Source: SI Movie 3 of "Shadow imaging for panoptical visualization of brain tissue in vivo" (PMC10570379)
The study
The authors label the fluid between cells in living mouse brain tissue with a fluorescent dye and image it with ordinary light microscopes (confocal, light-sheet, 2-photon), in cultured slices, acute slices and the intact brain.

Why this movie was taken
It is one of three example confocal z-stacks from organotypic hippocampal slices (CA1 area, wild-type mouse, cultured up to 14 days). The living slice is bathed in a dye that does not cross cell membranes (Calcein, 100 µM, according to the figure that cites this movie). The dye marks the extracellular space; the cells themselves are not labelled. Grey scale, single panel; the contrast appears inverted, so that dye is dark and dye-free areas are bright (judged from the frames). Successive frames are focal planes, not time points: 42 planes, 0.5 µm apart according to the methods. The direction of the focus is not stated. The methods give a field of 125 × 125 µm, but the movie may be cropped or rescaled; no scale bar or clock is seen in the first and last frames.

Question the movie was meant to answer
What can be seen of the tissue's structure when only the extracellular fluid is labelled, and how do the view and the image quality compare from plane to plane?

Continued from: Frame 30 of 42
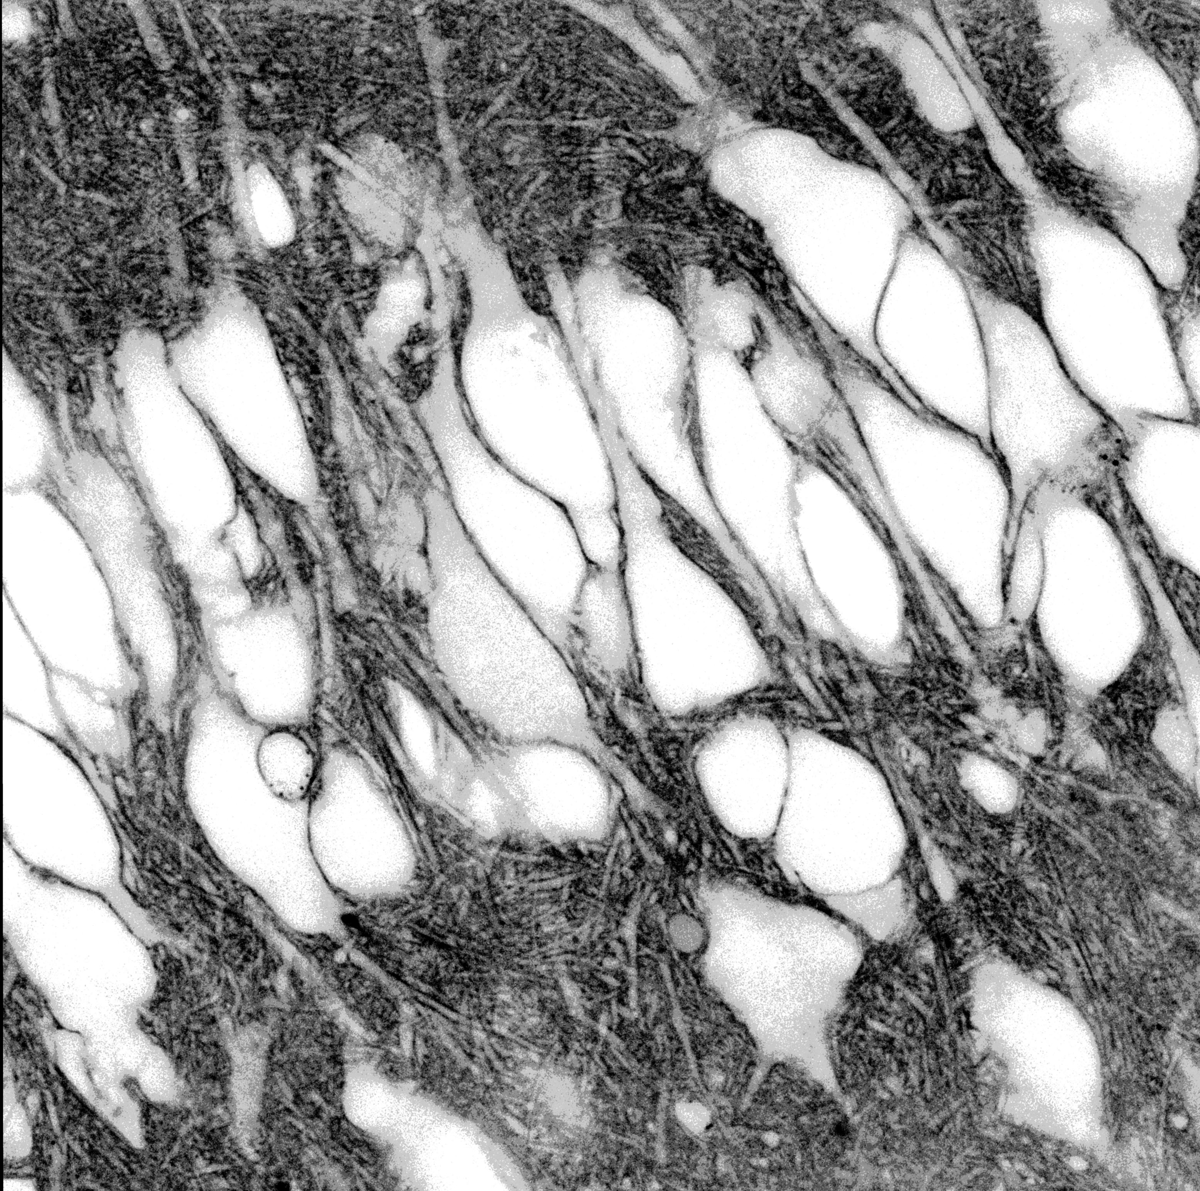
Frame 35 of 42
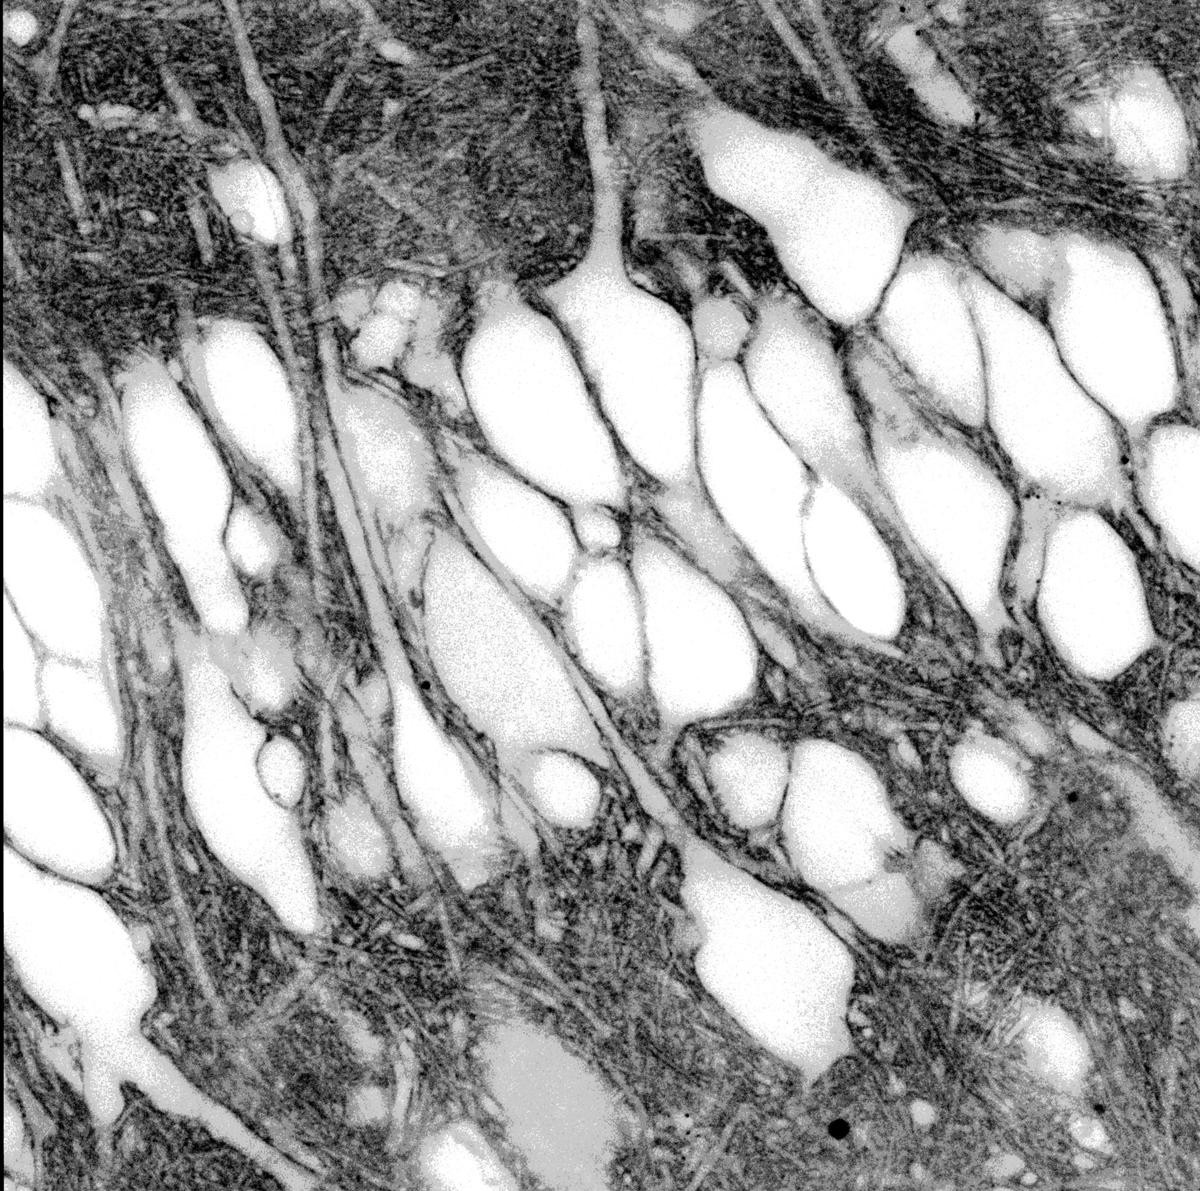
The pyramidal layer keeps its common polarity even in neurons displaced toward the presumed oriens side. The angular soma there now sends a long process between neighbouring somata toward radiatum, while its thin basal processes leave the plane. This resolves the earlier uncertainty: it is very probably a pyramidal neuron, not an interneuron. Two other neurons gain apical dendrites. A dye-free sliver fills out into a spindle-shaped soma whose dendrite runs far into radiatum, and a soma at the radiatum edge narrows abruptly into a straight trunk. At the oriens edge, a neuron shows a thick, branching basal dendrite.

The soma that had grey patches loses both its dendrite and the last patches, further supporting blur over leakage. In contrast, the pale body that entered above the two-lobed neuron is now a broad soma with a sharp outline, and it stays evenly grey although neighbours such as the triangular neuron are dye-free. A cap should lighten as the plane moves into the cell, as the angular soma has done. Slight Calcein entry through a compromised membrane is therefore possible, though blur from dye above or below it remains an alternative. In oriens, a second, greyer body enters with an even interior.

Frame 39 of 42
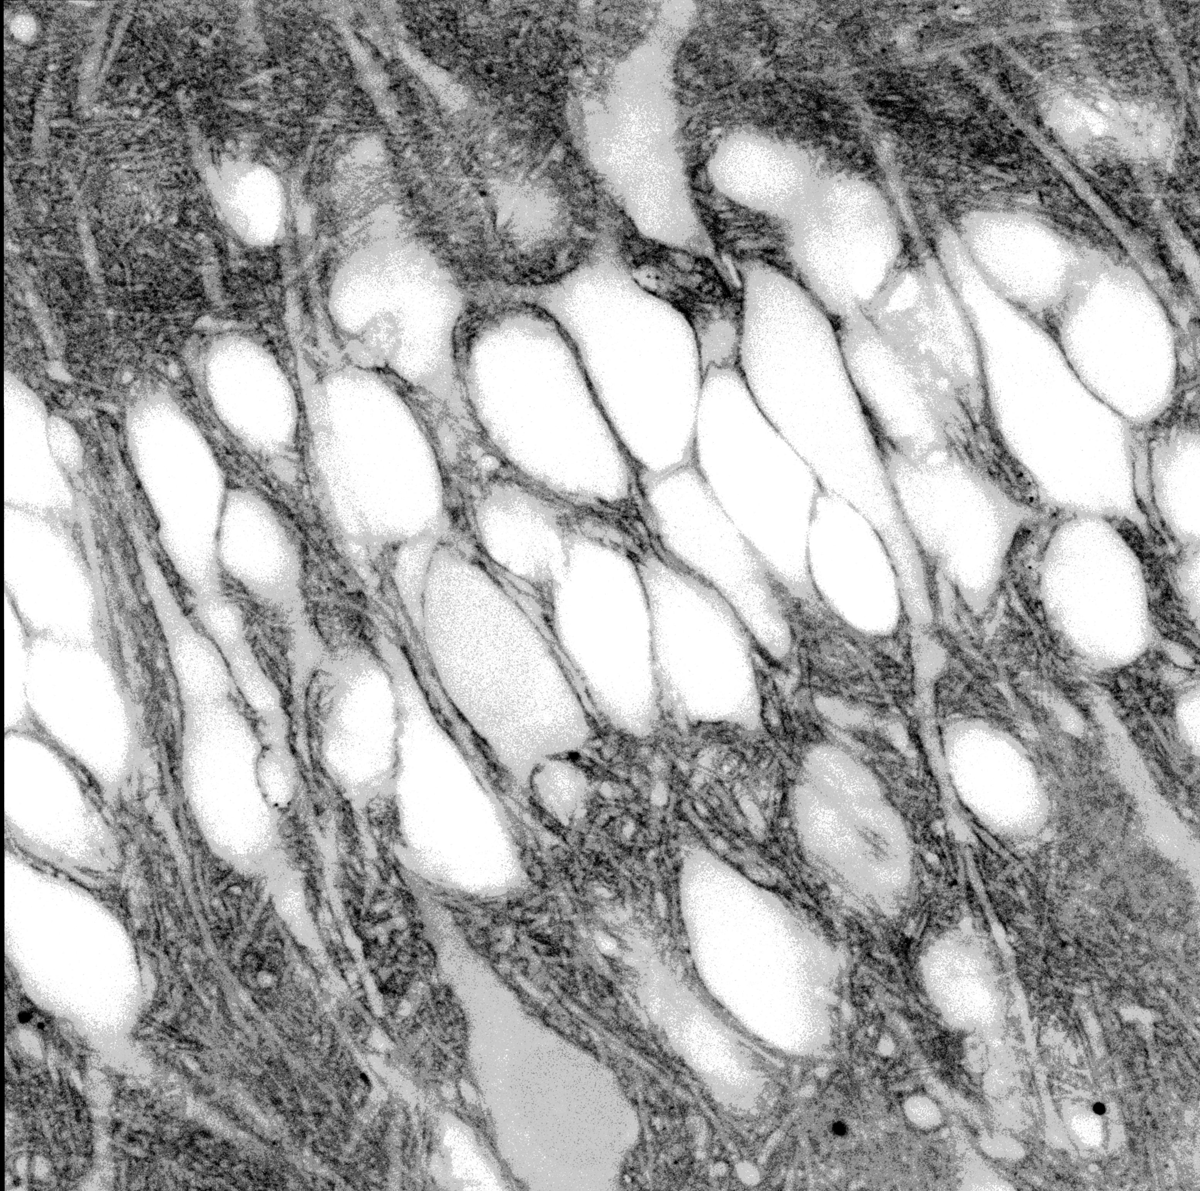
The section now shows more of the pyramidal layer's side facing stratum oriens, where basal dendrites spread. A neuron near the radiatum edge, blunt-ended before, lengthens into a spindle whose lower pole appears to continue into a thin process running far into oriens, very probably a basal dendrite, though an axon is possible. The angular soma and the soma with the straight trunk both lose their apical dendrites. Beside the angular soma, the tightly apposed pair that has been in view since the first plane comes to its end: the neuron that had carried the long apical dendrite turns patchy and streaked, and its partner disappears. This is expected when the plane grazes a cell's surface and the processes overlying it.

A cluster of small rounded profiles at the radiatum edge merges into one soma-like body, so they probably overlay or indented that cell.

The evenly grey soma stays grey. A grey body in oriens sharpens into a large, tapered, probably neuronal profile, and another enters in radiatum. Grey interiors with crisp borders beside dye-free neighbours strengthen the case for Calcein entering a few damaged cells, but do not prove it.

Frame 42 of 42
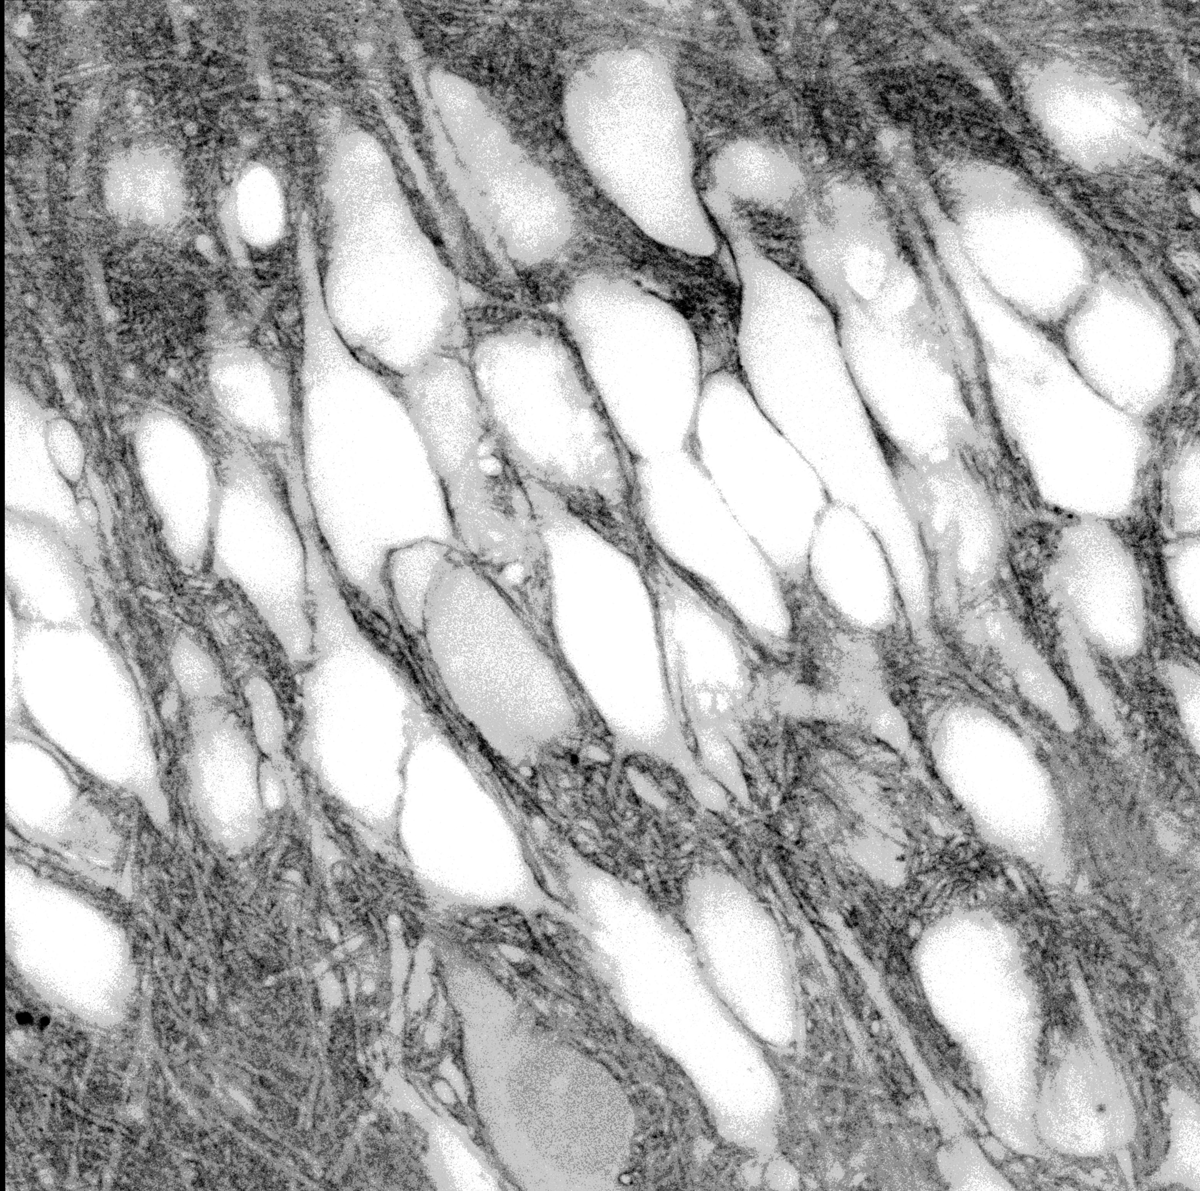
The pyramidal somata overlap in depth like stacked tiles, so the last planes trade one neuron for its neighbour. The angular soma in oriens narrows while the pale sliver beside it fills into a long spindle, with a thin fluid cleft between them; a soma further along oriens also enlarges. The streaked cell breaks up into neuropil, confirming that the plane was grazing its surface. Near the evenly grey soma, one closed oval gains a long apical dendrite toward radiatum, and another neuron gains a tapering basal process, so both are very probably pyramidal.

The grey body in radiatum becomes almost dye-free here, so the earlier suggestion of Calcein entry does not hold for it. The evenly grey soma and the large tapered oriens body stay grey; the latter gains a slightly darker disc, perhaps its nucleus, keeping dye entry plausible there.

Clefts and neuropil remain resolved to the end, so the fluid alone has revealed shape and polarity, but not certain cell identity.

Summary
Living CA1 tissue is packed cells separated by thin fluid clefts; Calcein fills the fluid, and intact membranes keep it out, so neurons appear as shadows. The frames are focal planes, so changes are anatomy, not behaviour, but they do not run one way through the tissue. The section moves off until about frames 8 to 10, turns back, and by frames 18 to 19 shows the starting tissue again; only from about frame 20 does it enter new depth. Even if every step were 0.5 µm, about 16 µm would be distinct tissue, and the steps look smaller near the turn than at the end. Dendrites that leave by frame 7 and return by frame 19 are the same ones seen twice. At frame 25, a diamond-shaped neuron's apical dendrite threads past an apposed pair. By frames 30 to 35, new somata fill the section; one on the oriens side gains an apical dendrite and is very probably pyramidal. At frames 39 to 42, the apposed pair leaves and neurons again replace their neighbours. Most somata exclude Calcein throughout, which suggests largely intact membranes; a few stay grey.

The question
The movie answers clearly what fluid labelling reveals: soma shapes and packing (frames 1, 25, 42), dendrites and cell polarity (frames 25, 35), clefts between touching somata (frames 1 to 25), and a fine neuropil mesh. Cell type, synapses and true cleft width remain unsettled.

Image quality is answered partly. Soma borders stay crisp in most planes. Fine neuropil contrast is nearly steady to frame 30, then falls by about a fifth by frame 42. The same tissue looks similar in frames 1 and 19, so fading of the dye signal was probably minor early on. Scattering with depth could explain the late loss, but the focus direction is unstated, and local tissue differences or dye supply could contribute.

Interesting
The return to the starting plane is gradual and slightly tilted, and two sister stacks show nothing like it. The slice probably settled or tilted against the focus drive; moderately sure, since an uneven drive is possible. Fixed beads in the slice, imaged in the same stack, would tell.

One soma, first a pale body at frame 25, stays evenly grey to frame 42 beside dye-free neighbours, as does a large tapered oriens body from frame 32. Slight membrane leakage could mark injured cells; moderately sure, since out-of-focus dye remains possible, and slices cultured beyond a week are reported to keep few damaged cells (PMC10902105). A membrane-impermeant nuclear dye would test this.

A sharply rimmed, dye-free rounded profile, roughly 6 µm wide at the nominal field size, wedges between two somata, and small dye spots line its inner margin in frames 30 to 34. It is one structure, reduced to a mottled cap near the turn (frames 7 to 13) and later indenting a soma (frame 35). A swollen process or a small glial cell could fit; low confidence. Sparse glial or interneuron labelling would show.

A partitioned, cell-sized profile near radiatum (frame 13) is smooth by frame 25. The partitions appear on both passes and only on one side of the cell, so processes indenting a soma, or local vacuoles, could explain them; unsure which. Correlative electron microscopy of the same cell would decide.

